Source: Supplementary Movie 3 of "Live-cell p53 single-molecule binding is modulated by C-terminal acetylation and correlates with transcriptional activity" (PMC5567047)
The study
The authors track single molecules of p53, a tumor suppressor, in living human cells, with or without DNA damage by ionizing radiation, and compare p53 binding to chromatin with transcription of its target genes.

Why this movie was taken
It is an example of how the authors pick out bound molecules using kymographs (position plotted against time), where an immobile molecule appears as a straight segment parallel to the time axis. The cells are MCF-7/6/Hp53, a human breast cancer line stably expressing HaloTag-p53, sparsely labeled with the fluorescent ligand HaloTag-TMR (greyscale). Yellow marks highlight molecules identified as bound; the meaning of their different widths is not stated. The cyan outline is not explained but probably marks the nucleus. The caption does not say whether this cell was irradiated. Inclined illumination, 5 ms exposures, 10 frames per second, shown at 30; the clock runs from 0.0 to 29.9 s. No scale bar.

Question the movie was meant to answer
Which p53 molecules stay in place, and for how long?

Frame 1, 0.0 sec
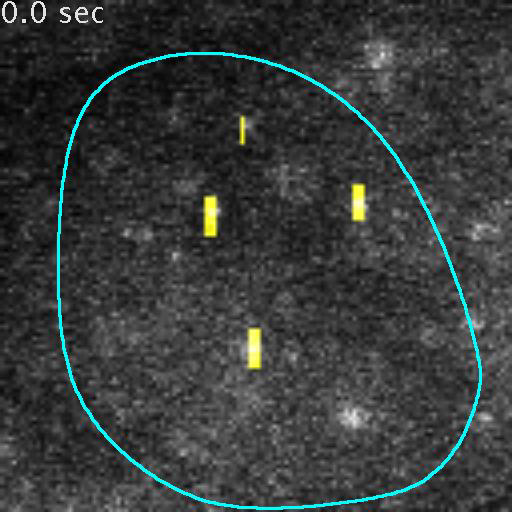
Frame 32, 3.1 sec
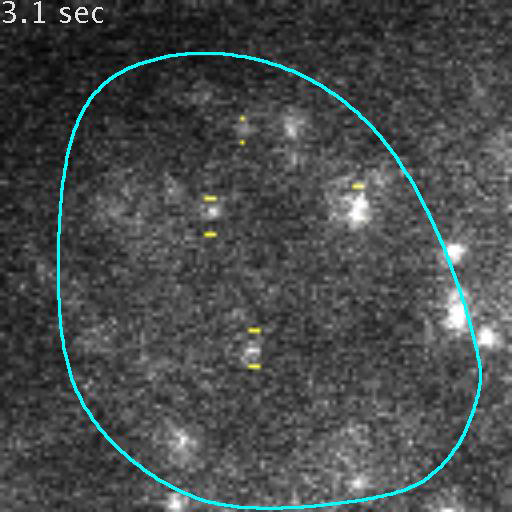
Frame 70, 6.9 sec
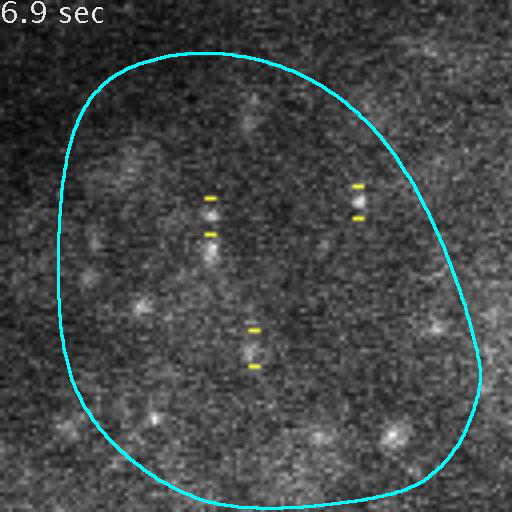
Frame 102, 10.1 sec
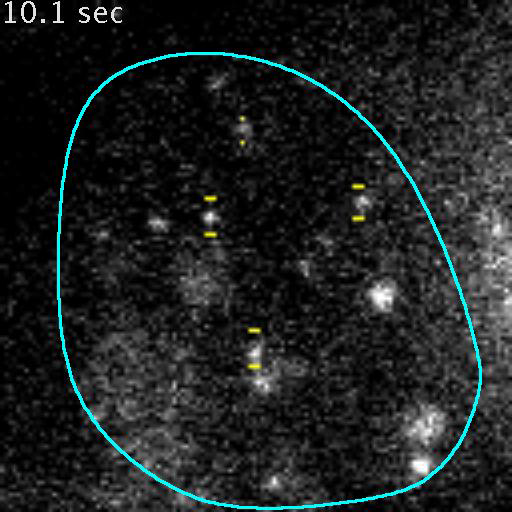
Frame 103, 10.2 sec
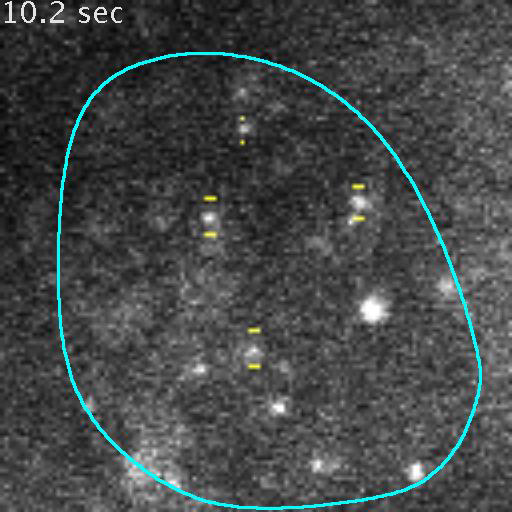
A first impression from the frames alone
Long-lived binding runs down with almost no replacement, although labelled visitors stay as numerous. Seen: four molecules are scored at 0.0 s, no new position is ever scored, the only later capture is at an old site, and none remains after 27.3 s. Compact unscored signals are still common at the end. Inference: at steady state, captures should balance releases. Four bound molecules with stays of very roughly 18 s would predict several captures in 30 s if the losses were mostly release. The shortage suggests that many losses are bleaching or defocus, so true retention is longer; or that many visitors are not binding-competent p53 (free ligand, clusters); or that capture into the long-lived state is rare. Selection of an example nucleus and length-biased sampling of already bound molecules could also contribute.

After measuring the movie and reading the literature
Four stuck p53 molecules vanish without lasting replacements
In this one example nucleus all four p53 molecules stuck at the start disappear within 27 seconds and no equally bright one settles for long at a new place, although moving p53 stays as plentiful; the cause is untested, and dye bleaching, chance and choice of example are enough to account for it.

What is untested comes first: no file here gives the bleaching rate of bound molecules, so the cause of the losses is inferred.

A transcription factor at equilibrium should land as often as it leaves. In this one nucleus p53 seems only to leave. Marks sit at four places, all present in frame 1 and gone after 27.3 s. All four spots are lost, at 11.7, 17.4, 17.9 and about 27 s, three of them abruptly. Marks restart at two sites, not one. The top restart is a scoring gap. The left one is real: about 5 s dark, then half the brightness at equal width, within about half a pixel.

Moving p53 does not run down: 4.3 compact spots per frame in the first third, 5.2 in the last. A detector blind to the marks finds eight later segments elsewhere; the bright ones drift or are brief, the stationary ones are dim, and none reaches 5 s at threshold 4. At threshold 3 a second later segment does reach 5 s, so the claim covers bright captures only.

The pattern is not general. Movie 2 has two long segments at the start and five or six later. Movie 1 has none at the start and one or two later, all after 30 s. Movie 5 partly resembles this one, but two of its four start signals last the whole 12 s. Set against Movies 1 and 2 the difference is not significant (p=0.089). The paper's kymographs also box later captures.

One nucleus is weak evidence. With two long-lived molecules on average and a 12 s stay, no capture occurs in about 10% of windows, and a four-molecule start without captures appears somewhere among 23 cells with 28% chance. With occupancy fixed at four, a stay above 40 s would be needed. The inputs are assumed.

My reading is bleaching of stationary molecules while visitors are renewed from outside the focal slice, helped by chance and choice of example. Against it, abrupt loss also fits release, and some residence times in Supplementary Fig. 2d reach about 40 s. Parental nuclei show no spots, which argues against free ligand but not against p53 unable to bind. The left return is unlikely to be a chance neighbour (1.3%); dye return and rebinding cannot be separated.

The nearest opened paper already states that dye lifetime shortens apparent residence (PMC5482060). What is left is a caution: level visitors beside falling bound signals could make total spot counts a poor bleaching standard. The next step is to count captures and losses over all cells at two frame intervals.

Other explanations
1) True long retention, losses almost all dye (about 10%). For: zero captures at occupancy 4 gives a stay above 40 s (95%). Against: above 25 s if the left return is a capture, above 20 s if typical occupancy is 2; the paper reports about 12 s after bleaching correction (Fig. 2d).
2) Mostly ordinary release, shortage by chance alone (about 10%). For: Movie 2 shows later long captures. Against: with occupancy 4 and 12 s stay, no capture is seen in 0.4%.
3) Defocus (about 7%). Against: three losses within about 1-3 frames, return of unchanged width. For: bottom fading, dim stationary signals.
4) Scoring only frame-1 molecules (about 4%). Against: no such rule in Methods, Fig. 2a boxes later captures, left restart is marked, mark-blind detection agrees. For: top gap shows imperfect scoring.
5) Visitors not binding-competent (about 4%). Against: parental MCF-7 nuclei are empty in the frame and the projection shown. That excludes free ligand there, not p53 unable to bind; clusters untested.
Left return, separate: chance match of any of 9 later segments within 2 px of the emptied site 1.3%, any of four sites 5%. Dye return or rebinding cannot be separated; half brightness is unexplained.

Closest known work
Nearest: PMC5482060 (opened), steroid receptor tracking: finite dye lifetime underestimates residence; correction fits the frame-dependent number of detected particles. Same: bleaching versus release. Differs: other factors; no capture-loss balance in passages read. Left as new: only this cell's level visitors beside falling bound signals.
PMC5567047 (source, opened): bleaching-corrected p53 residence, equilibrium assumed.
PMC11301680 (opened): TMR dark states and returns, in E. coli.
PMC10575952 (opened): p53 search; passages read do not treat capture-loss balance.
PMC4454023 (CREB residence; not opened, abstract only).

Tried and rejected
Top-site re-capture: a scoring gap. Hidden captures under overlays: overlays at four places only. Mean grey level as bleaching measure: rises from 60 to about 76, contrast varies by frame. Bright unscored spots as missed captures: drift or brief. Faint signal at (41,55), z about 3: too dim to interpret. Component-based detector: fragments at high thresholds, drops the right site at low ones. Repeated frames: none. Significance against Movies 1+2: p=0.089, not kept as evidence. My earlier "8 to 2" for the sister movies is narrowed: 6 to 2 with the stricter drift limit, with one pair probably a single molecule.

